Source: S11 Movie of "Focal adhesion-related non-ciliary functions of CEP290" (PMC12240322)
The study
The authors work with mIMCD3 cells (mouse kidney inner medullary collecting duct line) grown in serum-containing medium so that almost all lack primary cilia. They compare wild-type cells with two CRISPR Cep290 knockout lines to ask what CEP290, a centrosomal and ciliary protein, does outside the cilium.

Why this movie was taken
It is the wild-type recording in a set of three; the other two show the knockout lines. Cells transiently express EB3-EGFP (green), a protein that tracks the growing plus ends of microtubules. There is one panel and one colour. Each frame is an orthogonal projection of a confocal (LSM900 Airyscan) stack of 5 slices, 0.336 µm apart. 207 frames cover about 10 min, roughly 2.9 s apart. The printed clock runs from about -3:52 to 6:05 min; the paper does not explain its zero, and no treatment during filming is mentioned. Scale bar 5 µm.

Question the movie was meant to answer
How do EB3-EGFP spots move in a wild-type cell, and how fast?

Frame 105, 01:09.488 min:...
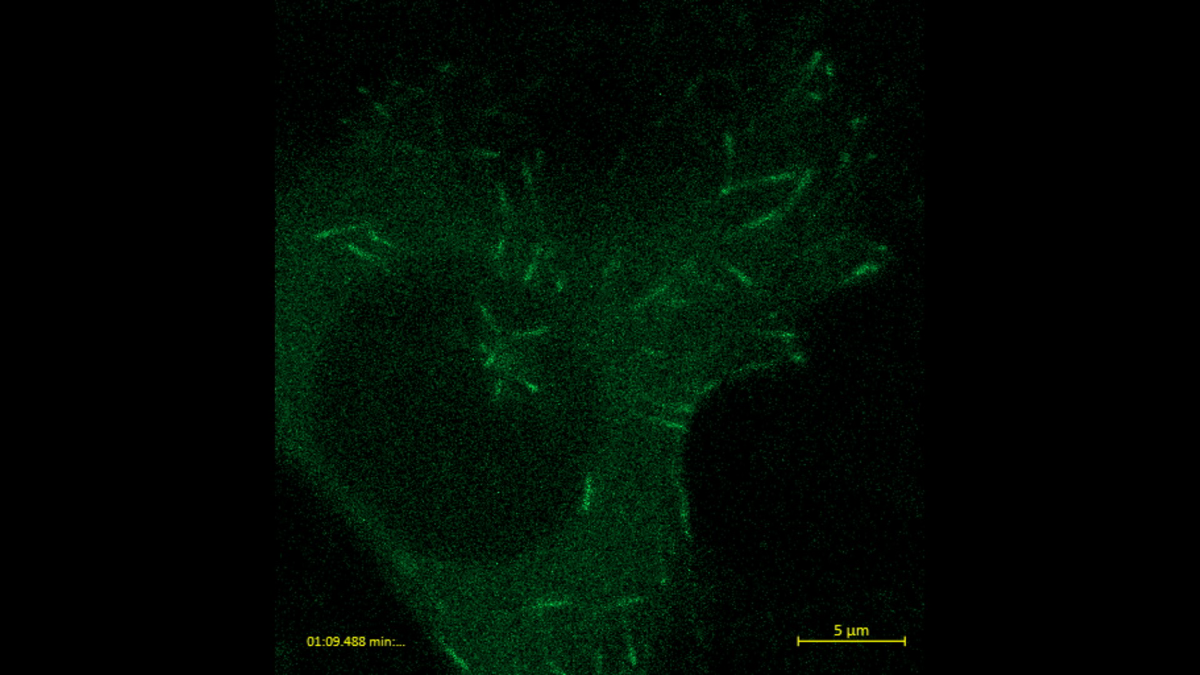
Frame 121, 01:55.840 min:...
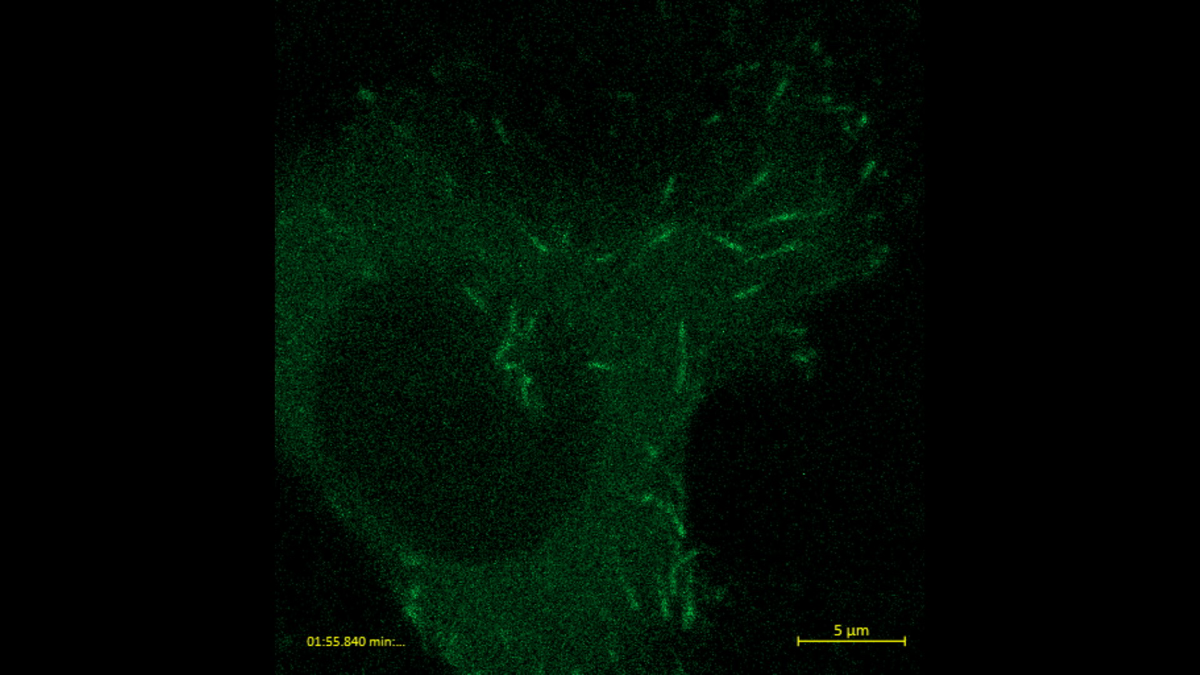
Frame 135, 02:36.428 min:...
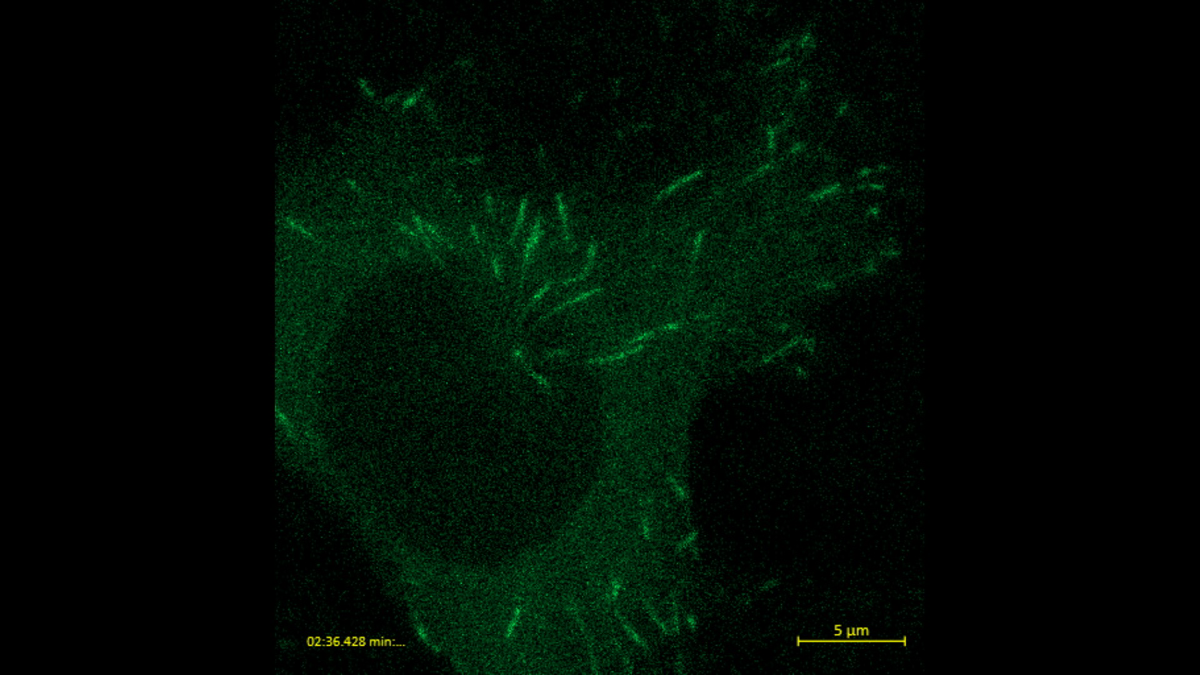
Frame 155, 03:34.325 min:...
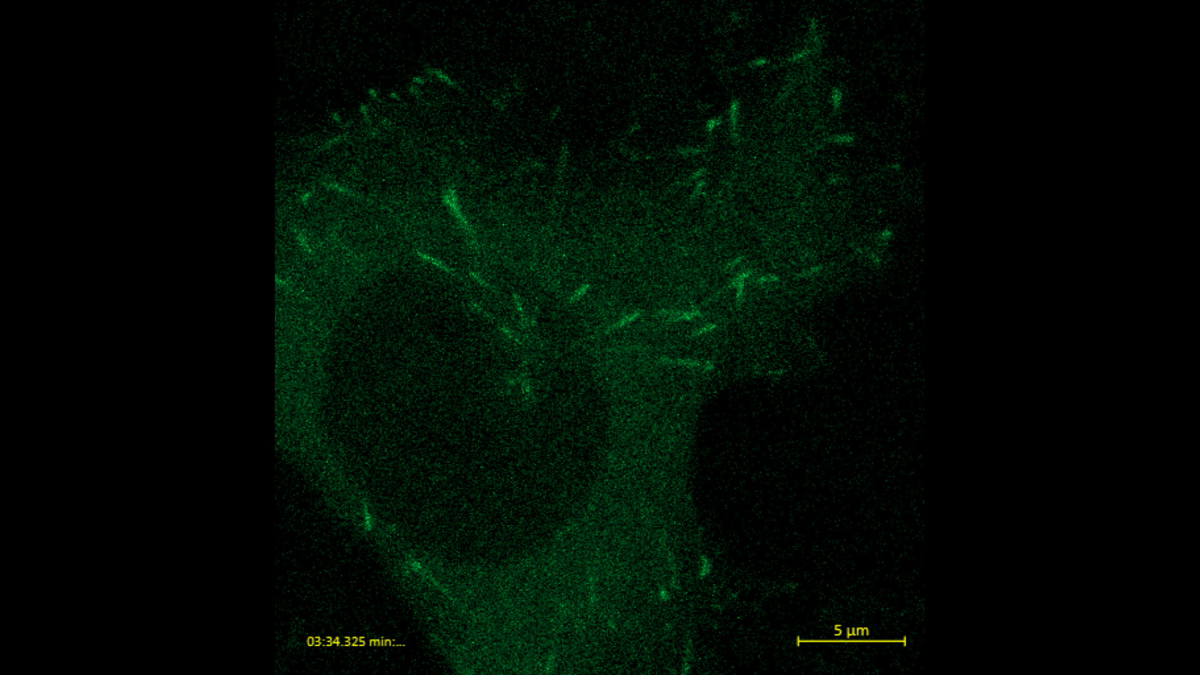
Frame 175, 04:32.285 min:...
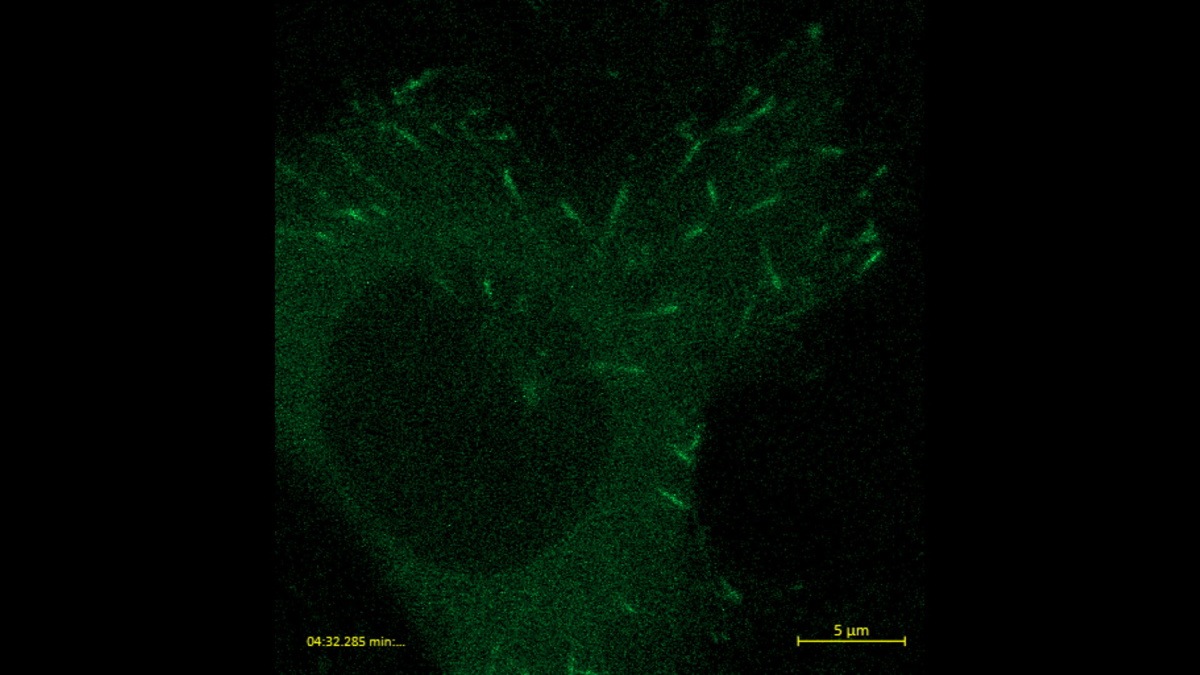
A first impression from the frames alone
One near-synchronous fan leaves a hollow centre, and a row of short comets later lines the margin. Seen: at frames 135-136 roughly ten comets stand in an arc at similar distances from the focus, with a nearly empty zone behind them. By frame 142 they are spread through the upper cytoplasm. By frames 154-155 a row of short, fairly evenly spaced comets lines the rounded margin opposite the protrusion. Inference: the tips started within a few seconds of each other and kept step, so a burst at the centre may reach the cortex as a volley about a minute later. That delay is plausible for roughly 10 µm at about 0.2 µm/s. Synchrony over a sector suggests a shared trigger, such as joint nucleation or joint rescue of older microtubules. The settling of the slices could help reveal the marginal row.

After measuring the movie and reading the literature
Staggered fan of microtubule tips, not a volley
A striking fan of growing microtubule tips in one normal kidney cell is real, but its 14 tips left the centrosome over about 28 seconds rather than together, and the later row of spots at the cell edge is mostly not made of those tips.

Growing microtubule tips leave the centrosome of this wild-type cell through most of the film. At frame 136 the upper sector is unusually full: ten tips lie 4-8 µm out, the highest count of 207 frames against a mean of three. The fan is therefore seen, once, in one cell. It is less tidy than it looks: its 14 tips lie 4.2-9.1 µm out, and a centre as empty as the one behind them at frame 135 occurs in 48 of the first 170 frames.

The main claim was a simultaneous start. Tracing all 14 tips back gives departures over 27.6 s, longer than the 20 s the reader named as refuting, and tips can be watched leaving singly. Against my reading, nine of the 14 estimates fall within about 7 s. Picking tips at similar radii in one frame partly produces such a core: their ages are not significantly more alike than those of tips chosen the same way in other frames (p 0.17).

Is the crowding chance? Departure scans say it could be (p 0.17-0.78; ring crossings 0.41-0.97). A shuffle of angular wedges says it is slightly too synchronous at 5-7 µm (p 0.018, or 0.042 without slow trends, uncorrected), and signal fluctuations exceed the shuffle in several bands. Without the fan most of this goes. One KO1 band gives a similar value, 0.043; KO2, with two foci, shows none at 3-8 µm. A mild upswing in output thus remains possible, as does a small focus or shape change: the upper cytoplasm brightens and the centre dims in these frames. No test here separates them, and the trigger is untested.

The row at the margin (frames 154-155) is seen too, and nine spots is that strip's maximum. It does not look like an arriving volley. Eight of 11 row tracks hardly move, the strip held a median of four spots earlier, and the margin brightens throughout. One fan tip clearly reaches it, ten frames too early. Three row tracks do move at growth-like speeds, and not all were traced to a source.

The paper reports only mean velocity from these movies. Radial emission from an interphase centrosome at tens per minute is established (28 per minute in U2OS). I judge this ordinary staggered emission: about 50% chance alone, 30% with a mild upswing, 15% mainly focus, 5% a true volley.

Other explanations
1) Mild upswing in centrosomal output (frames 120-129: 10 departures against about 3 per 10 frames overall). Not excluded; about 30%. For: signal tests in checks. Against: scan tests not significant.
2) Focus or cell-shape change. For: 20th-percentile level in the upper cytoplasm rises from about 25-27 to 31.6 at frame 138 and falls again, while the centrosomal region dims from 41-43 to 32-37 (map). Comets themselves add to this; no x-y drift. Plausible contributor to the vividness, about 15% as main cause of the excess count. Z-planes are needed.
3) True synchronous burst or joint rescue. For: the 7 s core of 9 starts. Against: 27.6 s total spread, unequal radii, ordinary age spread. All comets extrapolate to the focus, which speaks against rescue spread over the sector, though the fit assumes a radial path and cannot prove nucleation. About 5%.
4) Margin row = fan tips arriving as a volley. For: row count is the movie maximum; one fan comet does reach that margin (track from (448,190) at frame 136 to (376,103) at 144); three row tracks move at 0.12-0.23 µm/s. Against: that arrival precedes the row by ten frames; 8 of 11 row tracks hardly move; spots were present before; some comets run along the margin; the margin brightens and advances all through; outward lag correlation reaches 6-8 µm (0.31 at 11 frames) but at 8-11 µm never exceeds 0.1. Not every row spot was traced to its source. About 5%.

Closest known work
PMC4074188 (passages read): EB1-GFP ends emerge radially from a single interphase focus in U2OS cells at 28.4/min, falling to 10.9/min after Cep192 loss. Same: radial plus-end emission counted at an interphase focus. Different: cell type, EB1, averages only; no timing of bursts in the passages read. Left as new: only whether output fluctuates beyond chance, which is unresolved here.
PMC9879976 (passage search returned nothing; abstract only): ch-TOG and interphase centrosomal nucleation, no burst timing in the abstract. PMC3404095 (abstract only): EB3 growth at the leading edge. Searches 22-24, 30 and 31 found no paper on a synchronous interphase volley; that is a limited search, not proof of absence.

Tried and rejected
Nearest-neighbour linking gave short, fragmented tracks in the fan. Free beam-search backtracking jumped between comets; its start times were discarded. A strict path filter found 23 departures, 0 reversed; loosened to 58-64 against 8-14. That filter's list runs from frame 118.5, but its earliest fast comets would have passed the arc by 136, so the spread of the fan is taken from the 14 individually traced comets and not from that list. Angle-shuffle positive control: an artificially aligned fan at 6-8 µm peaks at 58,000, half aligned 35,000, observed 25,000. Repeated frames and x-y drift excluded.

